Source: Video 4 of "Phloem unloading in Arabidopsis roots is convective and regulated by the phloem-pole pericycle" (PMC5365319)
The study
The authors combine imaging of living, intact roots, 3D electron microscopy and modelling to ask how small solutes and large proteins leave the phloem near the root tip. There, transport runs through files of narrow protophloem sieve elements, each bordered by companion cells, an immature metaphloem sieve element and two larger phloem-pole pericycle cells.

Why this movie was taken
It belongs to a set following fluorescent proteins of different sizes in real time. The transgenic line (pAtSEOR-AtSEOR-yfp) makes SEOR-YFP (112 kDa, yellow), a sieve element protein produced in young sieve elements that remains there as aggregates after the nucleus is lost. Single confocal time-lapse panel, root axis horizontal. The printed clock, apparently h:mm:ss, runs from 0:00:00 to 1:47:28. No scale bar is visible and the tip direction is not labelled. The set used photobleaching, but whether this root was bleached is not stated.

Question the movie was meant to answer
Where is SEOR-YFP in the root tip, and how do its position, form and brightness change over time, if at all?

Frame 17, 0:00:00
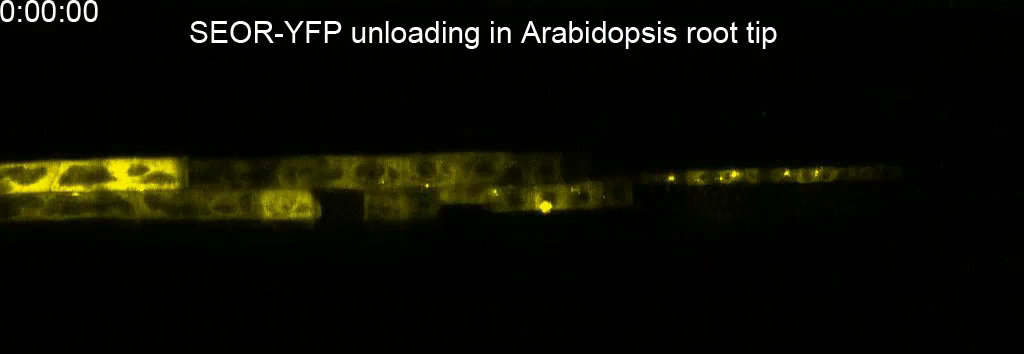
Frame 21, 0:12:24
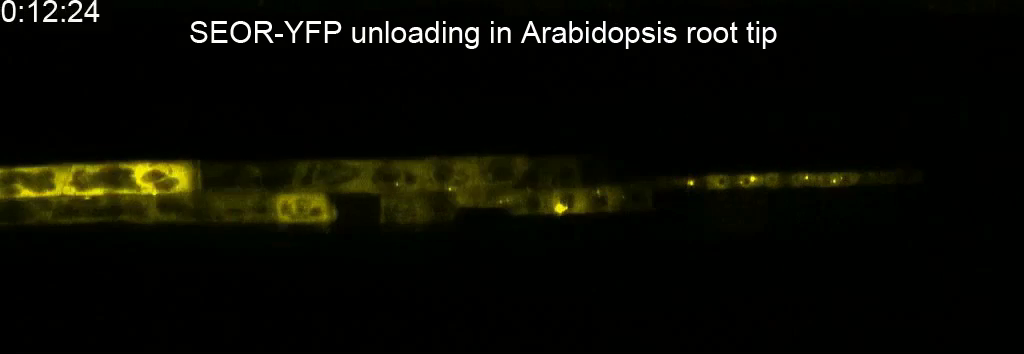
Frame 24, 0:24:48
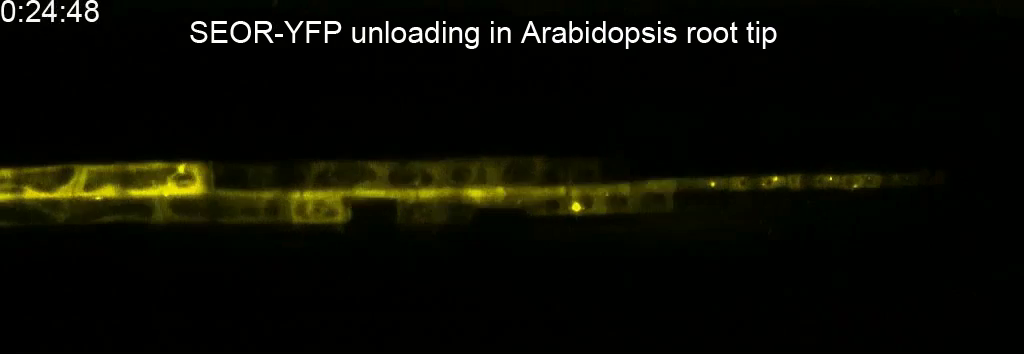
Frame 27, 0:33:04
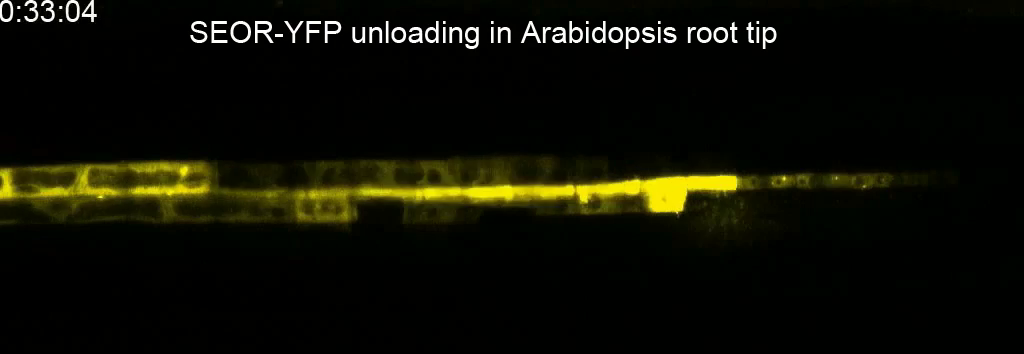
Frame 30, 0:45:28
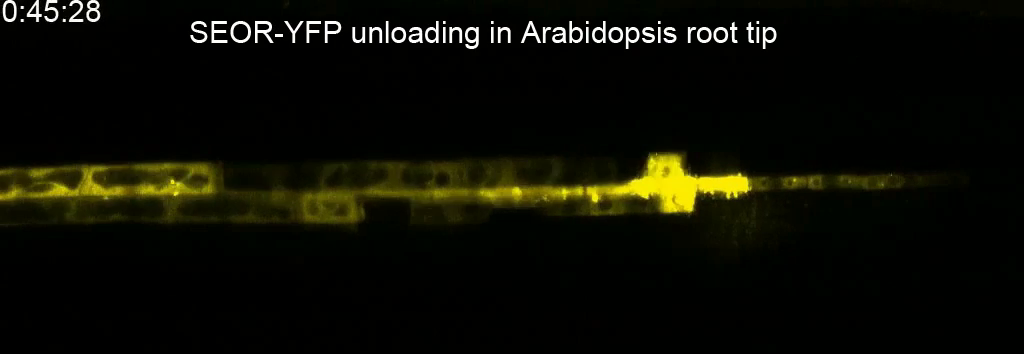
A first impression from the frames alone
A sieve element protein expected to stay put as aggregates appears as mobile, soluble-looking signal that fills a long stretch of sieve tube. Seen: no strand stands out at 0:16:32. A faint shootward strand appears at 0:20:40, a nearly continuous one fading tipward at 0:24:48, and saturation by 0:33:04. Known: SEOR is described as remaining in sieve elements as aggregates. Inference: a soluble pool was released upstream (aggregate disassembly, newly matured elements, or a disturbance) and travelled tipward. The rise takes several intervals. That is slower than a simple convective front in a functioning tube would be expected to be, so gradual release at the source may set the pace.

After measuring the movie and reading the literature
Sieve protein arrives as one smooth wave
In one root, a large phloem protein that the movie legend describes as remaining in clumps swept along the sieve tube as a smooth wave lasting about 20 minutes, and one of the three neighbouring cells that later filled did so just as the wave reached the tube's end.

First, what could not be tested: where the protein came from, whether it was soluble, and how fast the sap moved. This needs photoconversion, a flow tracer, z-stacks and more roots. There is one event in one root, and it was not repeated in either other movie opened.

SEOR-YFP is made in young sieve elements, where the Video 4 legend says it remains as aggregates. Here the tube between two pericycle files is first indistinguishable from its surroundings. A smooth strand then appears. Its shootward part reads 46, 79, 145, 148, 191 between 0:16:32 and 0:33:04, and 53 at 0:49:36, while nearby pericycle cells dim over the early rise. The early gain is shootward; by 0:28:56 the gain is almost all tipward. The fall runs tipward in six of six measurable bins, from 36.5 to 51.5 minutes. Focus or gain changes would not give this order, and the immature file ahead keeps its signal. Arrival from the shoot side fits best.

Several measurements qualify this. Half-rise to each bin's own maximum is not ordered along the tube. The strand never fully clears and rises slowly again near the end, when pericycle signal has faded. Frame 27 is 9-19% brighter overall and partly saturated. Refilling after bleaching is not excluded.

Pericycle timing is mixed. None of 16 windows beside the strand filled. Three cells near the tube's end did: one on arrival (25 to 247 in one interval), one over the following minutes, and one only at 1:06:08, long after the shootward strand had fallen. So arrival may time the first fill, but local control is still required. The first cell looks even and then clumps, although saturation hides early texture.

The reader inferred slow release upstream. The paper measured about 5-25 um/s in this zone, so a multi-frame rise suggests rising input, but slow or stop-start flow would look similar. Disassembly, maturation and disturbance cannot be separated.

The source already makes SEOR-YFP mobile: it enters the stream, crosses a graft and is unloaded, and Figure 5L shows the strand. 'Expected to stay put' is therefore an overstatement. Figure 9 gives a static scheme. I found no account of the smooth form, order or duration. The nearest other paper opened, PMC3700381, cites plugs moving slowly through sieve plates. Video 2 cannot decide repetition; in Video 3, GFP fills cells with no preceding bright strand in the frames viewed.

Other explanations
1. Focus drift onto an existing strand (about 5%): flanking cells do not change with it, the order of fall is tipward, and a PPP cell gains about tenfold in one step. No z-stack to exclude it outright.
2. Gain/display change (<3%): controls dim over frames 22-25; a 9-19% step at frame 27 only.
3. Refilling after photobleaching (about 10%): FRAP is stated for these lines, including SEOR, bleaching of this root unstated. Against: dark for about 16 min, then transient. For: the persistent late signal could be a refilled baseline.
4. Release from terminal or newly joined elements (about 7% as main source): for, the end is brightest later and frame 28 fades shootward; against, frame 24 shows the opposite gradient (145 at x=330-370, 60 at 615-655) and immature-file signal is kept. It may add signal at frame 25.
5. Slowed or resumed flow delivering stalled content: not excluded; a version of the best explanation.
6. Enrichment at a leaky end as water leaves and protein stays: can explain the late tipward excess, not the shootward-first gain or fall.

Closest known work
Nearest opened: PMC5365319 (source): same movie; mobile, graft-transmissible, batch-unloaded SEOR-YFP. Left as new: order and duration of the tube signal, its smooth form, and its timing against each PPP fill, in one root.
PMC3700381 (opened, passages): reports that earlier AtSEO-YFP work saw plugs move slowly through sieve plates and that fusions may assemble abnormally. Same: mobile fusion. Differs: plugs, not a smooth wave at an unloading zone.
Froelich et al. 2011, PMC3269875: could not be opened; known here only through PMC3700381.
PMC5909683 (search abstract only): P-protein bodies usually disperse as elements mature, so a dispersed pool is unsurprising.
PMC8879574 (search abstract only): heat-induced callose limits PSE-to-PPP unloading; no SEOR wave in the abstract.

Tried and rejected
Ridge contrast: noisy at frame 23 because walls and aggregates cross the path; replaced by registered differences. In a check the 24-to-46 creep at x=330-370 is mostly lateral shift (a check gives +6.7 for its last step). Half-rise to own maximum failed to show a travelling front; affected by the flat 24-25 step and saturation. Video 2 ridge test failed for lack of discrimination. Two Video 3 crops missed the file; a check corrected this. No um/s speed: no scale bar.

